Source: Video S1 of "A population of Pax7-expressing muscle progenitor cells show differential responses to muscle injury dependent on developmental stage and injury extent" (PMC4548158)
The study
The authors use living zebrafish larvae to study muscle progenitor cells that express pax7a, comparing developmental stages and mechanical muscle injuries of different size.

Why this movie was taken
It is part of the baseline description of these cells without injury. The larva is uninjured, 3 days post-fertilization (dpf), anaesthetised and embedded on its side in agarose. It carries a pax7a:eGFP transgene, so cells with an active pax7a promoter are bright (single grey channel). The transgene is also expressed in xanthophore pigment cells of the skin, which are reduced in number in this mutant background (pfe;mitfa). Each frame is a Z-projection of a confocal stack taken in 1 µm steps from the skin to the neural tube (x40 objective), one stack every 30 min; the printed clock runs from 0.0 to 14.0 h. Single panel; left is anterior, top is dorsal. The muscle blocks are myotomes, bounded by vertical and horizontal myosepta. No scale bar is printed. The stage is not printed in the frames and is taken from the caption.

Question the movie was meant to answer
Where are the GFP-positive cells in the uninjured myotome at this stage, and what, if anything, do they do over time?

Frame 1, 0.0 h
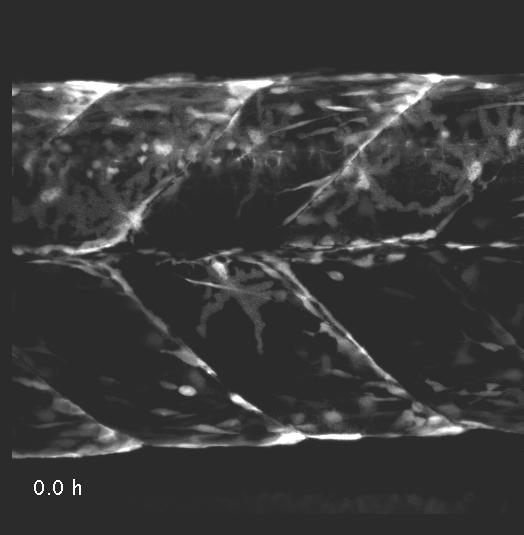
The trunk myotomes of this larva are blocks of multinucleated fibres anchored at the vertical myosepta and split by the horizontal myoseptum into dorsal and ventral halves. Pax7 marks muscle progenitors in zebrafish; from other work, many derive from the dermomyotome-like external cell layer, and they can divide, differentiate and fuse to add or repair fibres. Without a wound, the film asks whether they stay put or move, divide and differentiate on their own.

At the start, pax7a:eGFP cells are concentrated at the myotome borders: slender cells line the vertical and horizontal myosepta, and the strongest signal gathers at the dorsal and ventral edges, especially where these meet the vertical septa. Fewer cells lie within the myotome, many of them spindle-shaped and probably aligned with fibres. Much of the ventral interior is dark, as expected if differentiated fibres have switched pax7a off.

Not all signal is myogenic. The broad, branched, fainter cells, mostly dorsal with one just below the horizontal myoseptum, are probably xanthophores in the skin. The rounded dorsal spots could include deep neural tube cells, since projection merges depths. Two compact, oval ventral cells may be rounding to divide, but one frame cannot show that, nor whether any cell is quiescent.

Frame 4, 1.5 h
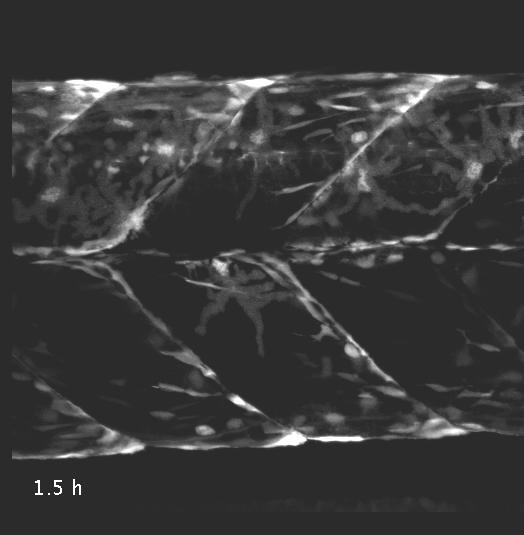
Some pax7a:eGFP progenitors are cycling in this uninjured muscle. The oval cell just below the horizontal myoseptum is longer and two-lobed at 0.5 h and by 1.0 h has become two small, slender cells lying end to end, still paired at 1.5 h. This supports the earlier guess that it was rounding for mitosis. The daughters lie roughly along the fibre axis, perhaps because neighbouring fibres constrain the division or their re-spreading. The other oval ventral cell has given way, already by 0.5 h, to a thin, elongated profile, probably two daughters that have re-spread, though their boundary is unclear.

Other cells are now rounding: one on a ventral vertical myoseptum, compact since 1.0 h after starting flattened, one beside a dorsal septum, one near the ventral edge and a fainter one under the posterior horizontal myoseptum. These are probably entering mitosis, but rounding alone does not prove it.

Next to the rounded septal cell, a branched cell remodels its processes while staying near the septum. Most border cells hold position, so proliferation here does not require mass migration. Two slender daughters do not yet show differentiation.

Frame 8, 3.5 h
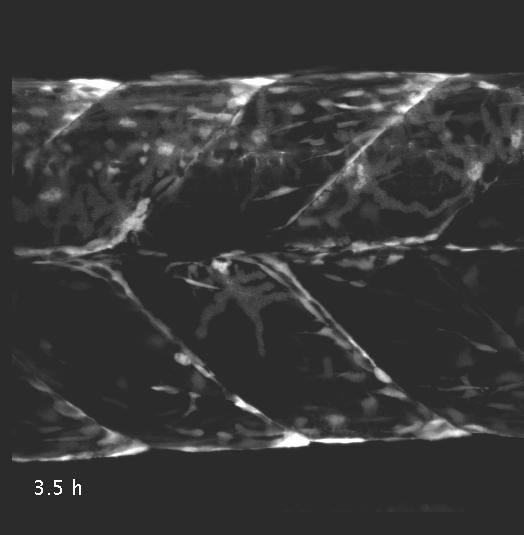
Division continues among the pax7a:eGFP progenitors without a wound, on both sides of the horizontal myoseptum, and daughters spread out locally. The rounded ventral-edge cell is two touching cells by 2.0 h, which then move apart along the body axis. A faint, probably deep spindle in the posterior ventral myotome rounds at 2.0 h, is two-lobed at 2.5 h and is two cells by 3.0 h. In the dorsal myotome a long spindle becomes a ball at 2.5 h, two touching cells at 3.0 h and a separated pair at 3.5 h. The thin ventral profile has also resolved into two cells, one of which branches by 3.5 h.

The rounded cells beside the dorsal and ventral septa lose that shape by 2.0 h and probably divided, but crowding hides their daughters. Another cell next to a dorsal septum is briefly round at 3.0 h, and two on the ventral septa compact by 3.5 h.

One spindle in the anterior ventral myotome behaves differently: bright at 1.5 h, it is gone at 2.0 h, with no pair or fragments. It may have fused with a fibre and diluted its eGFP, left the imaged depth or died; no fibre brightens visibly.

The branched septal cell draws in its broad arms and extends along the septum. The presumed xanthophores barely change.

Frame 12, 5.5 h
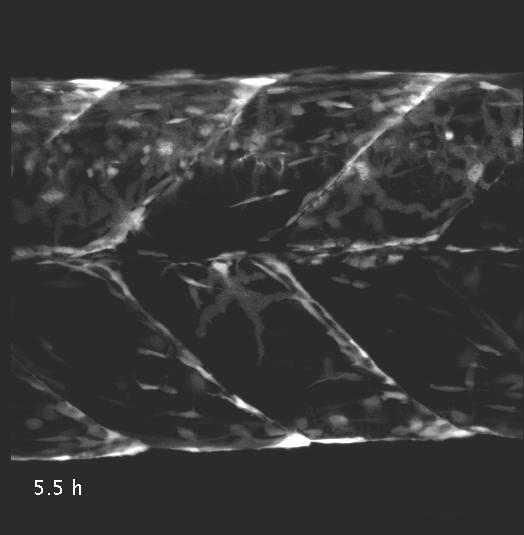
A pax7a:eGFP progenitor inside the dorsal myotome completes a division that is easy to follow because the surrounding fibres are dark. Spindle-shaped at 3.5 h, it has drawn in its ends and become a ball by 4.0 h, then two touching cells by 4.5 h. By 5.0 h these have re-extended into a slender tandem pair along the mother's axis. Rounding probably reflects cortical tension and loosened adhesion at mitosis, and the adjoining fibres may guide re-spreading. The daughters stay fluorescent, but eGFP can outlast promoter activity, so their fate is open.

The rounded cell on the more anterior ventral septum flattens by 4.0 h, and a slender cell then separates from it into the myotome, perhaps a daughter leaving the septum. The compact cell on the next septum becomes two bright bodies in line along the septum, probably a pair, though neighbours crowd it. A cell on the most anterior ventral septum is briefly round at 4.5 h, and a faint one in that myotome is round at 5.5 h. The branched ventral daughter becomes flatter and more fibre-aligned.

A small round body in the posterior dorsal myotome brightens steeply from 3.5 h. It is not new: a spot lay at the same place at 0.0 h and had faded. It is only about two thirds as wide as the mitotic balls and never pairs, so it may be a dying cell or debris, but this is uncertain.

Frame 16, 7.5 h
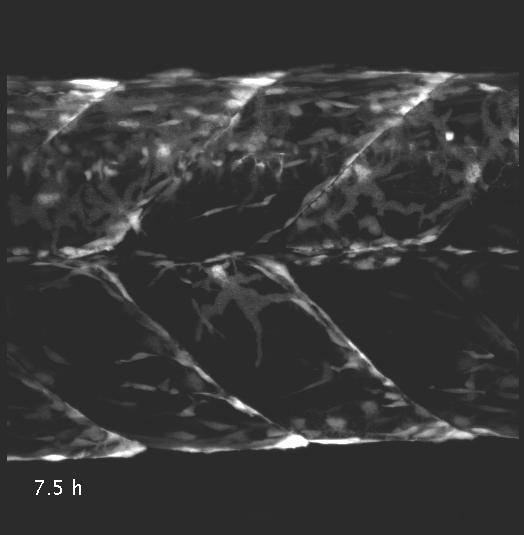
The pax7a:eGFP progenitors keep cycling and also become more mobile, with some moving along the fibres. The faint round cell in the most anterior ventral myotome is two cells by 6.0 h. Near the ventral end of the posterior septum, an elongated cell rounds into a ball at 6.5 h and is two slender profiles by 7.0 h, lying side by side rather than end to end. A ventral cell in the anterior myotome rounds at 7.0 h and is replaced by two small profiles, probably another division.

The first daughter pair, below the horizontal myoseptum, vanishes. Both cells are as bright as before at 5.5 h and both are absent at 6.0 h, while their neighbours persist. Fusion with a fibre would dilute their eGFP, and in wounded larvae fusing cells' GFP fills the host fibre at once (PMC4920144). No fibre brightens visibly here, so a shift out of the imaged depth or death remains possible.

The dorsal daughters separate by 6.0 h, lengthen and both move anteriorly between the dark fibres, well beyond the small sample drift. They remain separate and fluorescent. The cell that probably left the anterior ventral septum extends a long process into the myotome, while on the more posterior septum a cell sends a forked arm into the myotome from 6.5 h. The bright dorsal body stays round and unpaired.

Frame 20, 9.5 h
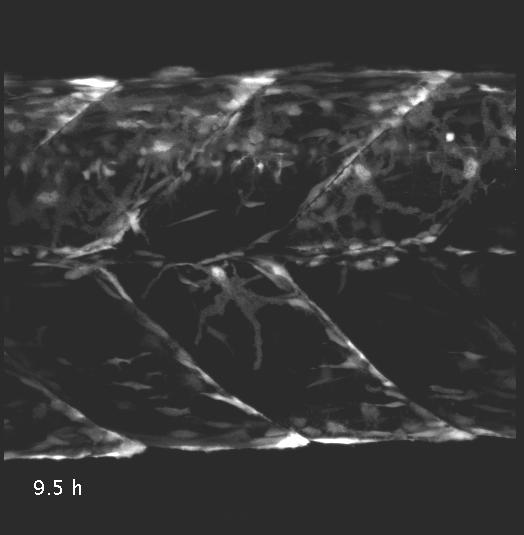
The pax7a:eGFP progenitors divide at the horizontal myoseptum and mainly migrate and reshape elsewhere. An elongated cell just under the horizontal myoseptum of the middle myotome compacts into a bright oval at 8.5 h and is two small cells end to end at 9.0 h, most simply a division; by 9.5 h only one of them can be told from the processes around it.

The dorsal daughters now behave differently. The anterior one, still a smooth spindle, keeps moving anteriorly along the fibres, well beyond sample drift. Its sister lags, shortens and by 8.5 h sends a side branch dorsally, so the gap between them widens slightly. The shared fibre environment may guide both cells, but their protrusive activity is not synchronised. Both remain separate and fluorescent.

At the more posterior ventral septum, the branched cell keeps its body at the septum and lengthens its arm across the myotome, passing over a fainter cell whose own long process shortens. This looks like probing from a fixed base rather than departure. A triangular ventral cell becomes a fibre-aligned spindle.

A cell where the anterior ventral septum meets the horizontal myoseptum draws in a long process and becomes compact by 9.5 h, perhaps rounding for mitosis. The arms of the presumed xanthophores begin to thin and fray. The bright dorsal body persists unchanged.

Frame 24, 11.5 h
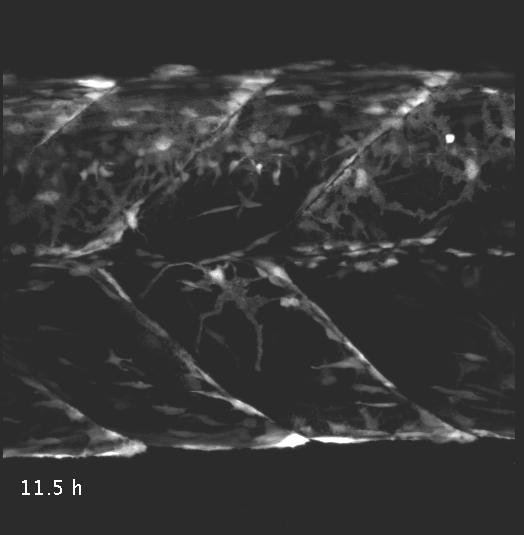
The pax7a:eGFP progenitors are still dividing near the myosepta, and motility inside the myotome proves reversible. Low on the anterior ventral septum, an elongated cell becomes a bright ball at 10.0 h and is slender again by 10.5 h. This was probably mitosis within an hour, although the daughters cannot be separated from neighbours. At the upper posterior ventral septum, a spindle compacts by 11.0 h and is a two-lobed body at 11.5 h, probably just divided, with the lobes along the spindle's axis and oblique to the septum.

The anterior dorsal daughter turns back after 10.0 h: it moves posteriorly along the fibres until its tip meets its branched sister, which barely shifts. Its migration is therefore exploratory rather than one-way. Contact could attract or merely stop it; projection may also hide a depth gap, and fusion is not shown.

At the junction of the anterior ventral septum and the horizontal myoseptum, the compact cell gives way to two bodies by 10.0 h. One stays at the junction; the other becomes a small spindle and has moved off into the ventral myotome by 11.5 h. It may be a departing daughter, or a cell that left a crowded border. In wild-type larvae Pax7 cells enter the deep myotome at about this age (PMC5667637).

The presumed xanthophores' arms become still thinner and more ragged, showing that they too remodel.

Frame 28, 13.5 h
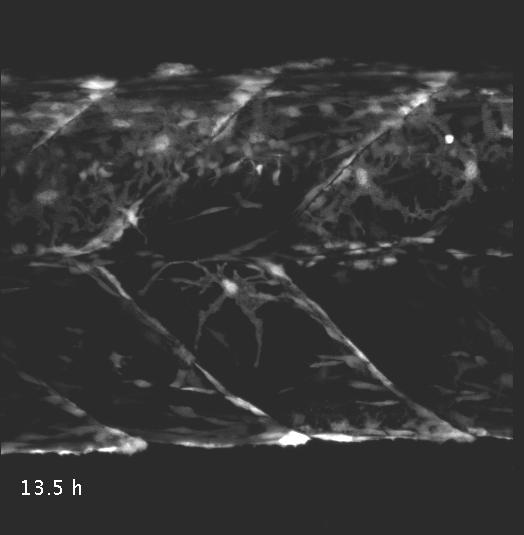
The pax7a:eGFP progenitors are still entering mitosis late in the film, and the dorsal sisters part after contact. The two-lobed pair at the upper posterior ventral septum re-extends into slender profiles by 12.0 h, supporting the earlier division call. Also at 12.0 h, a cell inside the posterior ventral myotome is a ball and by 12.5 h is two touching cells, which then part: a clear division. Midway down the septum, the long arm of the branched cell is gone at 12.0 h and a ball lies in front of it; two slender profiles follow, probably daughters. Further balls appear at the ventral end of that septum at 12.0 h, and deep in the posterior ventral myotome and low at the anterior ventral border at 12.5 h, but crowding hides any pairs.

The anterior dorsal daughter moves anteriorly again from 12.5 h, reopening a gap, while its sister stays put and keeps a forked anterior end, losing most of the ventral prong. Contact was therefore transient and did not end in fusion.

The presumed xanthophore below the horizontal myoseptum shifts its bright cell body into the centre of its arms while the long ventral tips hold position, perhaps by moving its nucleus within an anchored arbor. The bright dorsal body persists.

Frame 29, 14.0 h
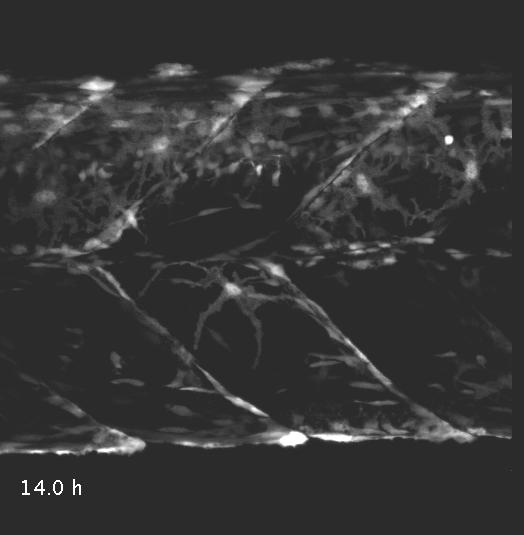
The pax7a:eGFP progenitors end the film still reshaping and probing along the fibres, with no new division completed in this half hour. In the anterior dorsal daughter the thick cell body slides further anteriorly while the two ends of the cell hardly move, as expected if the nucleus is carried forward into a process already laid down along the fibres. Its sister holds position with a short fork at its anterior end. Nine and a half hours after division the two remain separate and fluorescent.

In the anterior ventral myotome, a short oval cell stretches back into a longer spindle along the fibre axis without splitting, so brief compaction alone does not mean mitosis here. A branched neighbour draws in its arms and becomes compact; that could be pre-mitotic rounding, but the film ends before it can be tested.

Septal cells largely keep their places. Across 14 h, uninjured muscle thus shows local proliferation and reversible motility, with no visible fibre formation and no mass departure from the myosepta. The abrupt loss of a few single cells leaves open whether some fused with fibres.

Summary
Uninjured trunk muscle keeps a pool of pax7a:eGFP progenitors, concentrated along the vertical and horizontal myosepta and the dorsal and ventral myotome edges, with fewer cells between the fibres. Throughout the 14 h some of these cells divide: they draw in their ends, round up, split and re-extend, usually within 1 to 2 h. Clear pairs appear below the horizontal myoseptum (1.0 h), at the ventral edge (2.0 h), in the posterior ventral myotome (2.5 and 12.5 h), inside a dorsal myotome (3.0 and 4.5 h), in the anterior ventral myotome (6.0 h) and beside the posterior ventral septum (7.0 and 12.0 h); many other roundings at crowded borders are probable divisions. Progenitors within the myotome also migrate. The dorsal daughters move anteriorly from about 6.0 h, the leading one turns back after 10.0 h and touches its sister by 11.5 h, and they are apart again by 13.5 h. Septal cells mostly keep their places while extending and withdrawing processes, though a few cells leave. Three cells vanish abruptly. The surrounding fibres, probably differentiated, stay dark, so fusion is neither seen nor excluded. Presumed skin xanthophores remodel slowly.

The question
The movie answers clearly where the cells are: most lie at the myosepta and myotome edges, a minority between fibres (0.0 h, still so at 14.0 h), as other work finds for Pax7 cells at this age (PMC5667637). It also shows that some divide and move without injury; the dark dorsal myotome is the best evidence (3.5 to 5.0 h for division; 7.5, 11.5 and 14.0 h for reversible movement). The answer on fate is partial. Fibre formation is not visible, but eGFP dims with dilution or depth, the overall signal falls during the film and no fibre marker is present. Crowded borders hide daughters, projection merges depths, and pigment or neural tube signal complicates the dorsal half, so the dividing fraction cannot be measured. One larva at 3 dpf cannot show change with stage.

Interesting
1. Three myotome cells disappear within one 30 min step: a ventral spindle (1.5 to 2.0 h) and both daughters of the first pair (5.5 to 6.0 h). The loss is clear, the cause unknown. Fusion would dilute eGFP into a large fibre, but it was very rarely observed for pax7a:GFP cells joining existing fibres in wounds (PMC4920144); death of such precursors was not seen in uninjured larvae (PMC9399818). Leaving the imaged depth is also possible. Test with a fibre membrane marker and deeper stacks.

2. The dorsal sisters behave differently: by 8.5 h one migrates while the other lags and branches, then they touch and part. This could reflect unequal fates or merely local cues. The behaviour is clear, the cause unknown. Track many pairs in 3D with a myogenin reporter.

3. The presumed xanthophore below the horizontal myoseptum moves its cell body to the arbor's centre, mostly between 11.5 and 14.0 h, while its long ventral tips hold; its arms thin from about 8 h. This may be nuclear translocation during pigment-cell remodelling, or light stress. I am fairly sure of the shift, unsure of identity and cause. Add a xanthophore marker and nuclear label, and vary light dose.

4. A small round body in the posterior dorsal myotome is present at 0.0 h, fades, then brightens from 3.5 h and stays very bright to 14.0 h without dividing. It is smaller than the mitotic balls. It might be a dying cell, an arrested cell or fluorescent debris. Confidence is low. Test with annexin V, a macrophage reporter and a nuclear label.

